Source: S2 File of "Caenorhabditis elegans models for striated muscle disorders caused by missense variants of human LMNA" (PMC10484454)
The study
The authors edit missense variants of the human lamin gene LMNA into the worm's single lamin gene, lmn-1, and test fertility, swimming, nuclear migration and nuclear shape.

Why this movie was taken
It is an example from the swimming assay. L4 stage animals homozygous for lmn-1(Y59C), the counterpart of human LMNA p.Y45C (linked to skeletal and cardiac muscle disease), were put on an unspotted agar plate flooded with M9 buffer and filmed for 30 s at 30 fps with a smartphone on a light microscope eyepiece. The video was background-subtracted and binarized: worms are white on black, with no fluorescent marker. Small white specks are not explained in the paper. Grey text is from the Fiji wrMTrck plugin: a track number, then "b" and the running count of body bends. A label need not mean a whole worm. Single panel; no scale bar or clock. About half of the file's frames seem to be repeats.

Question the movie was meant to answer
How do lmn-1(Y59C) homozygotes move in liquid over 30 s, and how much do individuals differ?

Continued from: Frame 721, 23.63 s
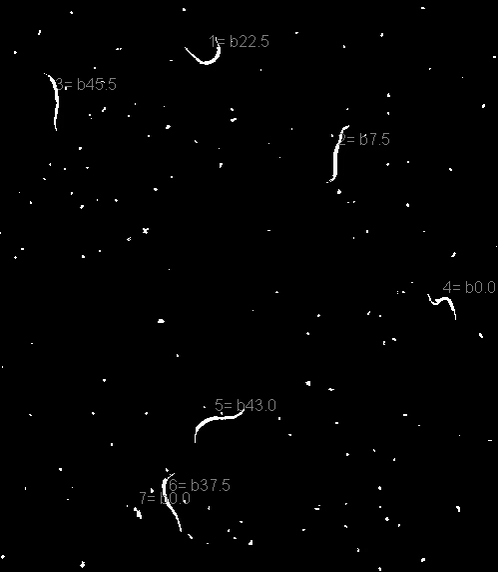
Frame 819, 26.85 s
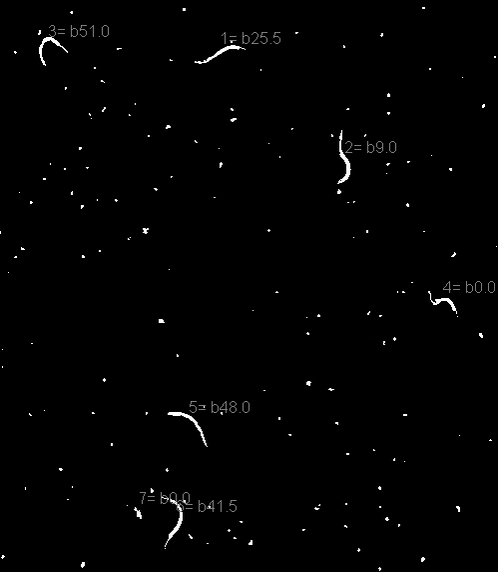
Worm 2 bends with much of its body rather than flexing only one end. Muscle along one side draws it into a deep C by 24.72 s, relaxes to a shallow S by 25.24 s, and forms a similar C by 25.77 s, a repeat of about 1 s. Its lower half then bends the opposite way by 26.85 s. That is faster than its earlier 2.4 s cycle, which weakens fixed mechanical restraint and favours variable motor drive, perhaps a shift between crawl-like and swim-like states.

Two good swimmers coil again. Worm 6 hooks near 23.85 s, closes into a full ring by about 24.9 s and is open by 25.24 s. Worm 5 keeps shortening one side from 25.21 s into a nearly closed ring by 25.5 s, then opens by 25.73 s, swinging its blunter end to a new heading. That coil, not fatigue, explains its half-second without a count. Worms 3 and 5 still gain 5.5 and 5.0 counts and advance at least half a body length.

Worm 1 keeps its slow rhythm until 25.24 s, but stays in a U from 25.77 to 26.32 s, so its switching still lapses. Worm 4's middle remains folded, but both ends slowly shift between about 24 and 26 s, which could be residual muscle activity or fluid moving a limp body.

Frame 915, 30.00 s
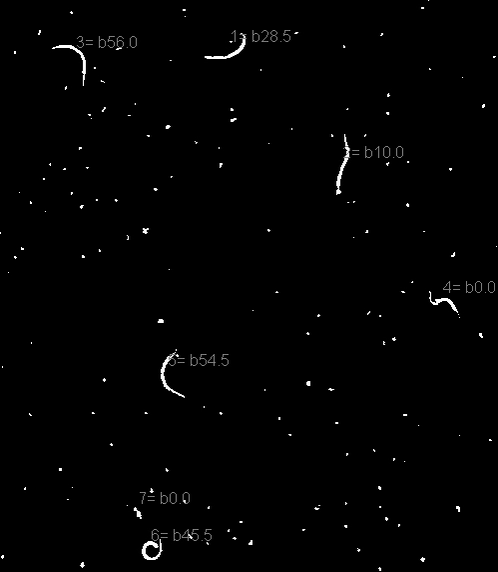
Over 30 s, the five active mutants span from near-wild-type swimming to slow, partial bending. Worm 5 adds 6.5 counts in the last 3.15 s, about 2.1 per second as at the start, and travels nearly a body length, so its muscle and motor circuit show no fatigue.

Worm 3 contracts one side into a near-ring at 28.42 s, is straight by 28.95 s and points along a new axis. Deep coiling thus appears in all five, and rapid release again suggests a turn. Worm 6 hooks deeply near 28.0 s and releases, then closes from a U into a ring by about 29.7 s that is still closed when the movie ends. Worm 1 alternates at about 1 count per second, its U still deeper. Worm 2 slowly relaxes a mid-body bend into a shallow S. Worm 4's folded middle never opens.

Final counts (56, 54.5, 45.5, 28.5, 10 and 0) show how widely animals of one genotype differ. Y59C may contribute through muscle or motor control, since reduced swimming of this mutant is reported elsewhere (PMC10751582), but with no wild-type animals in this field, ordinary variation or handling injury cannot be excluded.

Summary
Alternating dorsal and ventral body-wall muscles bend each worm, and in wild type, motor circuits coordinate that alternation and coupling along the body turns it into a travelling wave. All six worms carry Y59C in their only lamin, yet they behave differently. Worms 3 and 5 alternate rapidly throughout, with brief lapses, averaging about 1.8 to 1.9 counts per second, and worm 6 averages 1.5. In all three, bends start at the blunter end, probably the head, and the worm moves toward it. All five active worms also make closed or nearly closed coils. In worms 3, 5 and 6 these mostly open within about half a second and often leave the worm on a new heading, as turns would, although worm 6 is still coiled at 30 s. Worms 1 and 2 each send bends from the thin end toward the blunter end and then coil, near 6.5 to 8.2 s and 7.4 to 10.4 s, which resembles the reversal and deep turn of wild-type worms (PMC4653917, PMC5030097) but is slow. Worm 1 otherwise alternates at about one cycle per second from roughly 14.8 s, weakly from 18 to 20 s and with one side often stronger. Worm 2 mostly flexes its blunter end while the thin end stays hooked, with broader bending around 24.7 to 26.9 s. Worm 4's middle stays folded while its ends shift slightly. Fast reversals persist late, so 30 s of swimming causes no obvious fatigue in the best swimmers.

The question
The movie answers the descriptive question clearly for these six worms, but not the cause or the size of any defect. Y59C homozygotes range from sustained swimming to near immobility. At 30.00 s the counts are 56 (worm 3), 54.5 (5), 45.5 (6), 28.5 (1), 10 (2) and 0 (4). The 8.21, 14.31 and 18.97 s frames already show a similar separation. Counts are approximate because wrMTrck missed some of worm 2's local bends and counted some of worm 1's incomplete reversals. Reduced swimming of Y59C animals is reported elsewhere (PMC10751582), but this field has no wild-type worms. The paper's example captioned wild type also holds one immobile folded track, one slow worm and several coils, while most worms in the example captioned as the most severe variant reach about 46 to 63 counts. Single examples therefore cannot stand in for controls, and neither coiling nor one immobile worm can be assigned to Y59C. Handling injury, developmental stage and ordinary variation remain possible.

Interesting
1. Worms 3 and 5 have almost equal counts and similar path lengths, about eight body lengths each, but by 30.00 s worm 3 lies about 3.5 body lengths from its start and worm 5 only about one. Worm 5's repeated coils near 13.3, 16.5 and 25.5 s, with other changes of heading, probably explain this. Midline tracking of turn frequency against wild type would test it.

2. The slow worms become more active: worm 2 gains 1.5 counts by 14.31 s and 8.5 afterwards, and worm 1 also speeds up. They may enter the swimming state late after immersion. Confidence is low to moderate, given the counting errors. Longer recordings, timed immersion and motor-neuron or muscle calcium imaging would help.

3. Worm 4's ends move mainly in the first 2 s and between about 24 and 26 s while its middle stays folded. This could be residual muscle activity in a severely affected or injured worm. Confidence is low, since fluid flow or thresholding could shift the outline. Unprocessed video, touch tests, and muscle and nuclear imaging of the same animal, with muscle-specific rescue in siblings, would separate these.

